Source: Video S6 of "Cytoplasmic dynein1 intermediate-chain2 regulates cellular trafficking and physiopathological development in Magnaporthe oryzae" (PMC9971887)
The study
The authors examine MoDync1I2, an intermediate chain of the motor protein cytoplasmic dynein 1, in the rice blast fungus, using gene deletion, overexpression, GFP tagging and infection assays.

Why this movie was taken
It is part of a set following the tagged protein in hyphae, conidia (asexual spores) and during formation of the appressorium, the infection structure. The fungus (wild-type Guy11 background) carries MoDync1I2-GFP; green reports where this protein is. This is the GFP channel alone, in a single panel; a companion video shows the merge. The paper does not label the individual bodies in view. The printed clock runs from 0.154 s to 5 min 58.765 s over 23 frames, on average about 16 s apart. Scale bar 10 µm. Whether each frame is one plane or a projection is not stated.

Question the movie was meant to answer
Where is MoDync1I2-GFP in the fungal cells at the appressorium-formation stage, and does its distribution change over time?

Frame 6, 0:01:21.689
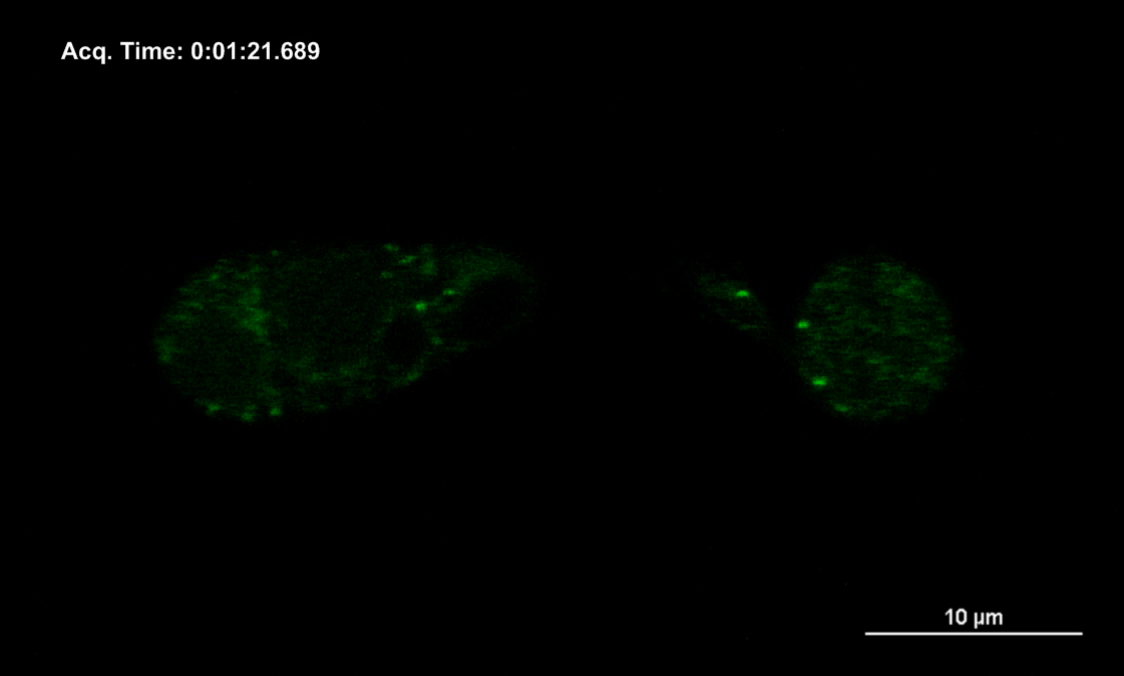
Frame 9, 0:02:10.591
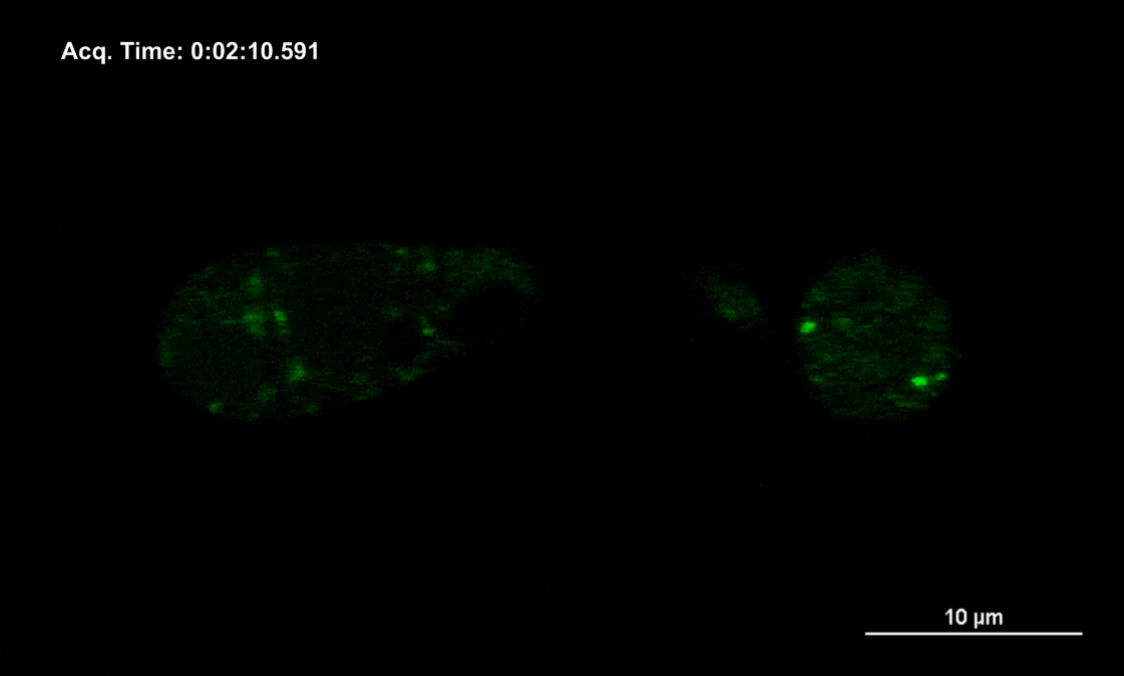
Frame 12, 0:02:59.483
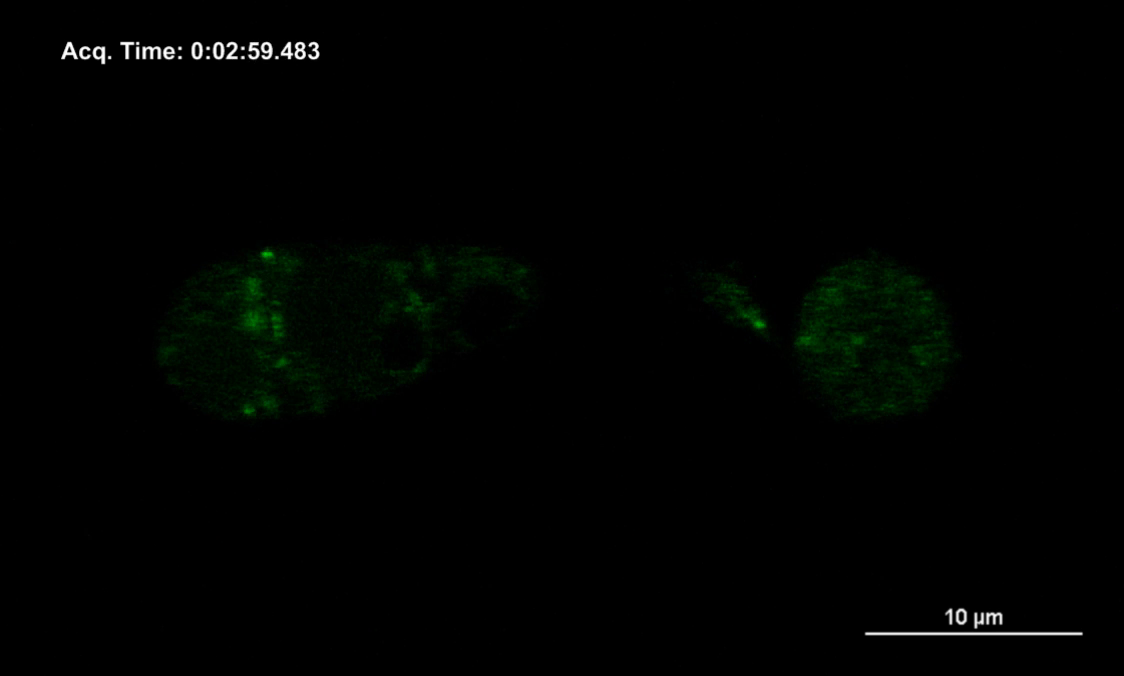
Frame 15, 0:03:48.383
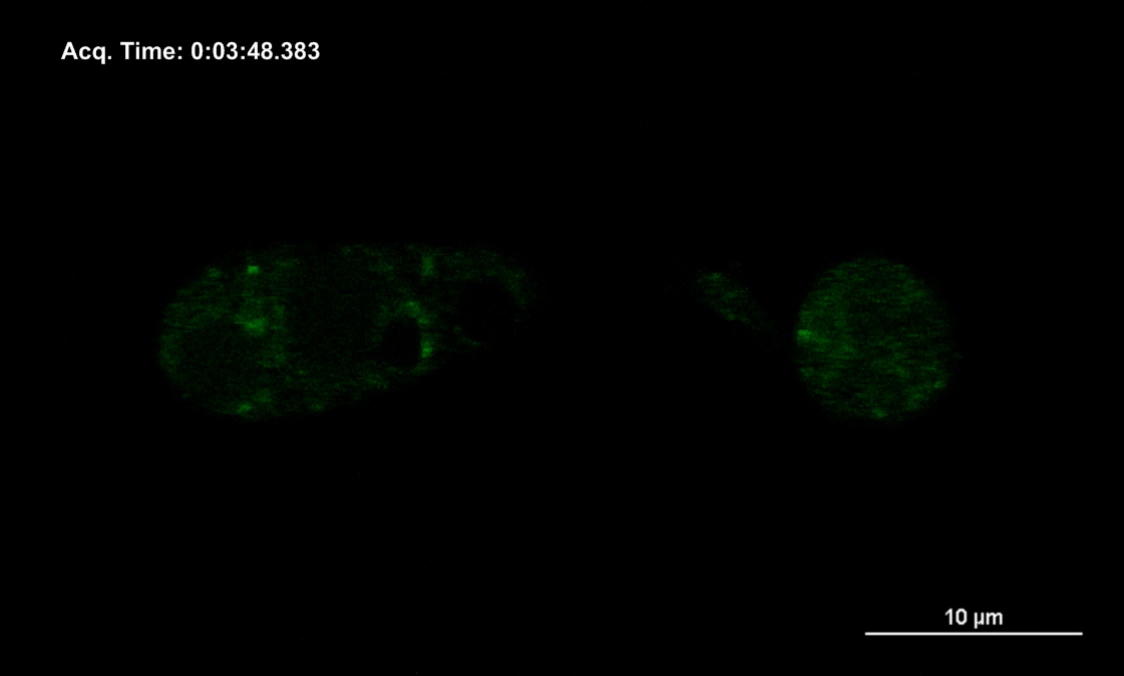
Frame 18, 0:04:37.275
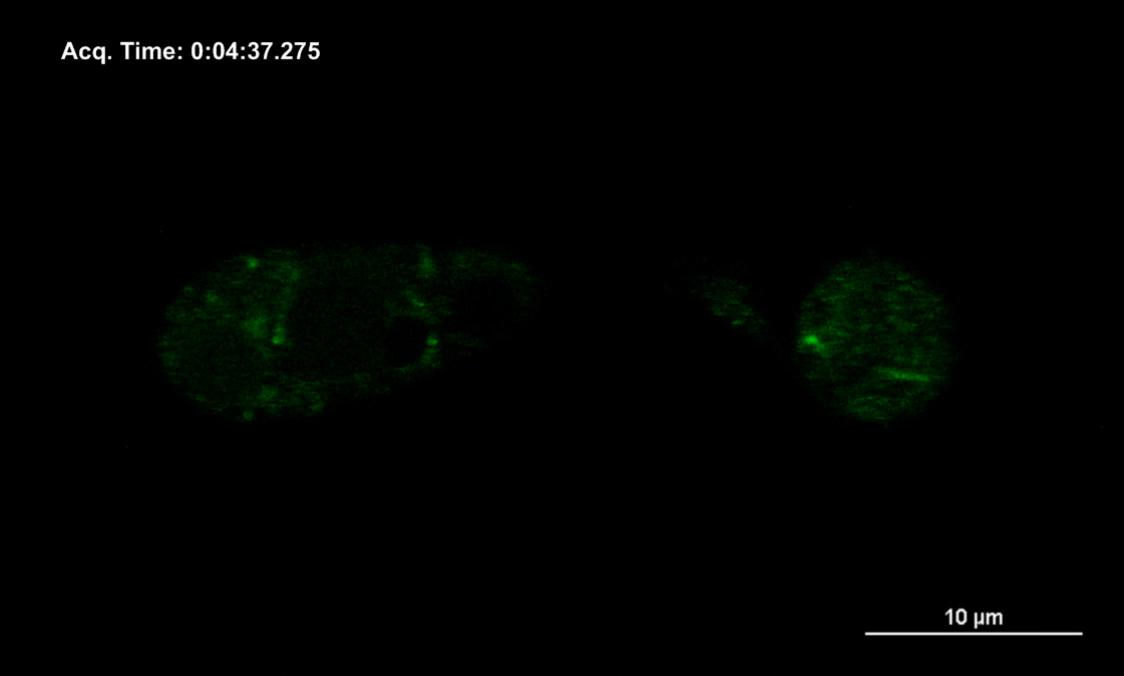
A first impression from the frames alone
One cortical site at the appressorium neck repeatedly loads MoDync1I2. Seen: foci return to nearly the same place at frames 6, 8-10, 13-14 and 16-21, with dim periods between, whereas most other cortical foci last one or two frames. The site then becomes one end of the track. Known: in other filamentous fungi, dynein gathers at microtubule plus ends before taking endosomes away. Inference: the neck may be a specialised capture or loading zone at the entrance to the infection cell.

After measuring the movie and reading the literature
Motor protein lingers at blast infection cell neck
In the one rice-blast infection cell filmed, tagged dynein was seen at the inner edge near the germ tube for most of six minutes and a bright line later started there, but one cell cannot show that the neck is a special site or that it is repeatedly reloaded.

Dynein carries cargo towards microtubule minus ends, and in filamentous fungi it also gathers at plus ends. The first reader saw tagged dynein return repeatedly to the neck of one appressorium and proposed a loading zone. That needs many cells, full volumes and microtubule or septum markers, none of which exist here. The one test of neck preference that allows for persistence came out negative.

The spot is real in this one cell. It lies just inside the junction of germ tube and appressorium in the bright-field companion. A perimeter kymograph found a focus there in 18 of 23 frames; the next position reached 9. Drift was small, nothing was saturated, and bright-field sharpness was steady until the last frame.

Its behaviour differs from the description. Frames 11, 12 and 15, passed over as dim, still hold signal. Linked through time it is one track of 17 frames, about 4.3 minutes, against five or fewer elsewhere. At a stricter threshold it splits in two, so a lasting patch and a renewed one cannot be told apart. It wanders by about a micrometre, and a line runs from it in frame 21.

Placing foci at random in each frame makes the neck look exceptional. Placing whole tracks at random gives equal occupancy 44% of the time. In frames 1 to 9, up to 19% of the rim did as well as the neck. A laxer count scored another spot in the same cell just as often. The neck is not shown to be special.

In one conidium, dynein sits at both septal centres in all 23 frames, with lines running from them. In one hypha, foci recur near a septum, by eye. The septal pore organizes microtubules in Aspergillus nidulans, though this is not recognised in Neurospora. I infer that the neck patch is a microtubule end or attachment point. Against close kinship with septal foci, it is weaker, 3.6 against 6.3 to 8.0 times the cell median, and no neck septum is visible. Chance position is the main rival. A loading zone is less likely: no departing cargo is resolved at 16 s.

The paper reports only cytoplasmic and plus-end signal. Its Figure 2C, another appressorium, shows scattered puncta and no outstanding neck spot. The nearest paper opened describes persistent Tea1 at septa in this fungus; dynein at the neck was not found in print.

Volume imaging of many appressoria with microtubule and septum markers would decide whether neck foci outlast others.

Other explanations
1. Specialised loading or capture zone at the neck (first reader): about 10%. For: best-occupied rim position, 18/23; an independent per-frame rotation null never exceeds 0.57 in 2000 runs against 0.78 observed. Against: that null ignores persistence. Rotating whole tracks gives mean maximum 0.74, p = 0.44 at 2.2x, 0.33 at 1.8x, 0.11 at 3x. With the site set from frames 10-23, frames 1-9 show 0.56 occupancy, equalled or exceeded by 19% of the perimeter (5% at 1.8x, 18% at 3x). No departing cargo is resolved.

2. A long-lived microtubule end at the neck by chance: about 25%. One cell cannot separate it from the best explanation. A second region at 309-337 deg also recurs (9/23 near 321 deg) and a nearby line is seen in later frames.

3. Focus or sampling effect: about 10%. Steady DIC sharpness speaks against gross defocus, but plane thickness is unknown and other rim foci fade after frame 9.

4. Noise or compression: under 1%. The spot is over 3x the rim median in most frames and appears in the merge.

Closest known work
Nearest opened: PMC10881174 (by passages). In M. oryzae, Tea1-GFP forms a cortical structure at septation that persists after septum formation, and nodes around the appressorial septin disk. Same: a lasting cortical site in this fungus. Differs: a polarity marker, not dynein, and no neck focus in the passages. Left as new: a lasting dynein patch at the neck side of one appressorium.

PMC9971887 (opened): same protein and movie; reports cytoplasmic and plus-end signal only.

PMC10823093 (opened by passages): names the septal pore of A. nidulans as a microtubule-organizing centre, and says these alternative centres are not recognised in N. crassa, so the septal analogy may not extend to M. oryzae.

PMC10932144 (opened by passages): M. oryzae plus-end protein Mal3; dynein mentioned only as a plus-end protein.

PMC6065395, PMC9882315 (opened by passages): A. nidulans work; no septal dynein focus found.

PMC9802684 (abstract only): dynein accumulates at plus ends in Aspergillus.

None of the eight searches returned a report of dynein at the appressorium neck; open-access titles and abstracts only.

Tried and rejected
Independent-frame rotation null looked decisive; set aside because foci persist, and the track-rotation null is not significant. Held-out site test on frames 1-9: weak. Box occupancy count: finds the visible conidial septal foci, but also scores ordinary spots highly, so it is not used as proof. Drift, saturation, repeated frames and visible defocus checked and rejected as causes. Not tested: passage of foci across the neck (too few frames), hyphal septal occupancy (by eye only).

